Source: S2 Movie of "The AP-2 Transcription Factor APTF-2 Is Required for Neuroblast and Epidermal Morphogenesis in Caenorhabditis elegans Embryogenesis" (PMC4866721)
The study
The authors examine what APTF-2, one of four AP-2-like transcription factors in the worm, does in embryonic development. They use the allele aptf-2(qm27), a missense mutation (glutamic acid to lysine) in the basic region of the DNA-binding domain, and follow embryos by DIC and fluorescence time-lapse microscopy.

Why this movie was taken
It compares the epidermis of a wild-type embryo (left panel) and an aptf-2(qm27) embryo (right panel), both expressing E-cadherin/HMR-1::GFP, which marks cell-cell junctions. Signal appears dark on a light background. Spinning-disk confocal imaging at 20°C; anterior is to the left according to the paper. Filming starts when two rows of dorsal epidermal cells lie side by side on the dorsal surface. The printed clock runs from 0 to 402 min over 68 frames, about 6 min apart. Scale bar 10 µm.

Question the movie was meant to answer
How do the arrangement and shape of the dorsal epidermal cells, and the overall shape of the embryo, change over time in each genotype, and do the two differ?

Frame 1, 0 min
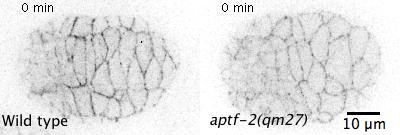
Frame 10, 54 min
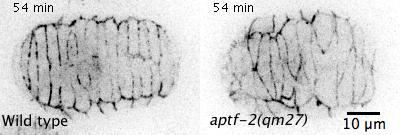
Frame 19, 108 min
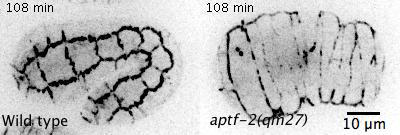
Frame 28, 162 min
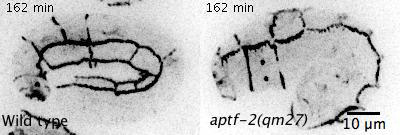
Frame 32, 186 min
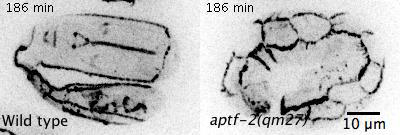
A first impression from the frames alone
A small closed cell outline at the dorsal-seam border collapses into a dense HMR-1 knot. Seen: a closed oval about 7 µm long at 0 min flattens to a lens at 18 min. It is a ring of about 5 µm at 30 min and about 4 µm at 42 min, with a dark triangle attached, and by 54 min only a dense triangle of about 2 µm remains. The embryo keeps its dorsal view meanwhile. A thick step in the lateral border can then be followed, less certainly, to the notch seen at 108 min. No matching shrinking ring is obvious in the wild-type panel. Known: loss of apical area accompanies ingression, extrusion of dying cells and apical constriction. Inference: a cell is leaving the sheet, or a neuroblast or misplaced cell is being squeezed out. A lost cell would give a new reason for uneven packing. The notes do not mention it.

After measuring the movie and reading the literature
A small skin-edge cell closes in both genotypes
In one mutant worm embryo a small cell at the edge of the back skin shrinks to a dense junction spot, but a smaller one does the same at a matching place in the one wild-type embryo, and earlier, so this may well be a normal event running late rather than a defect.

What cannot be tested comes first: this is a flat junction-marker movie of one embryo per genotype, so whether a cell goes inside, dies or is squeezed out, and which cell it is, stays unknown.

The observation itself is real. In the mutant a closed outline at the lower dorsal-seam border is visible in every frame from 0 to 42 min. Its area falls from about 23 to 3.7 µm², and by 54 min only a dense triangle remains. The first areas depend on a faint edge; those from 18 min barely do. At 48 min the settings disagree (6 or 36 µm²). Knot brightness rises, then falls by 66 min, with saturation and a general brightening of junctions, so it carries little weight. Tilt is unlikely: the seam cell further outward keeps 50-58 µm².

The first reader's contrast with wild type does not hold. The wild-type lower border has a small triangle of 8.6 µm² that falls to 3.5 µm² by 12 min and becomes a knot by 24 min, while its seam neighbours do not shrink. The mutant's upper border has another, closing by about 30 min. That makes 3 of 4 borders. The fourth, wild type's upper border, gave no closed outline, and it lies at the edge of view; an earlier hint by eye is withdrawn. So presence on both sides is shown for the mutant only.

The best account, about 65%, is a routine loss of surface by a small non-epidermal cell, finishing roughly 30 min later on one mutant side, which would fit the slow development the paper reports. Against it: the mutant ring starts larger, its seam neighbour is wider, and Fig 9B's wild-type series shows no obvious ring at its three time points. A mutant-specific event on that side therefore keeps about 20%. Missed ABarp divisions differ among six lineaged qm27 embryos, and affected ABarp cells include lateral neuron and glia precursors, so an ABarp cell is plausible but a guess.

The paper draws this outline in Fig 2A, uncoloured, and no passage I read discusses it. Reviews opened describe ingression and junction-rich sealing elsewhere, not here. The other movies give no clean test; S4 has similar anterior bars, untracked. The result is a real observation with a probably ordinary explanation, and low interest.

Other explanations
(1) Mutant-specific squeezing out of a misplaced or undivided cell on the lower side, unrelated to the wild-type triangle: for, larger start, later closure, and ABarp divisions missed differently in each of six lineaged qm27 embryos (S7 Fig); against, wild-type counterpart at 1 of 2 borders, no shed body seen. 20%. (2) Death with engulfment: untestable here; the paper says the excess-apoptosis phenotype was never observed in qm27, Fig 3A shows it only in gk902. 7%. (3) Tilt or focus: against, seam cell further outward keeps its area. 4%. (4) A junction gap or fold, not a cell: against, closed outline over eight frames. 4%.

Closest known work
Nearest opened: PMC13072950 (keyword passages): review of C. elegans morphogenesis; catenin-rich rosettes seal sites where cells go inside, and neuroblasts/arcade cells ingress in the head. Same: a surface closing over leaving cells with junction enrichment. Differs: other cells, place and time. What is left as new: only the place and the late closure in one qm27 embryo. PMC4866721 (opened): same movie, draws the outline, silent on its closure. PMC7151205 (keyword passages): intercalation review, no cell leaving this border found. PMC10911278 (keyword passages): C-lineage DVC/PVR neuroblasts, no exit described in those passages. PMC5127194 (keyword passages): CDC-42 in intercalation, nothing found. PMC7544503 (abstract only): HMR-1 in neuroectoderm involution. That neuronal sisters of epidermal cells go inside is established lineage knowledge, not read here in a primary paper.

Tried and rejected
Wild-type upper border segmentation came out negative. Tilt/focus tested by neighbour areas. Duplicate frames excluded. Watershed on the seam cell was unstable (15-162 µm²), replaced by hand polygons. Watershed leaks after closure (17-36 µm²) discarded. First contrast attempt discarded. Counting seam cells to name the cell left as a guess.

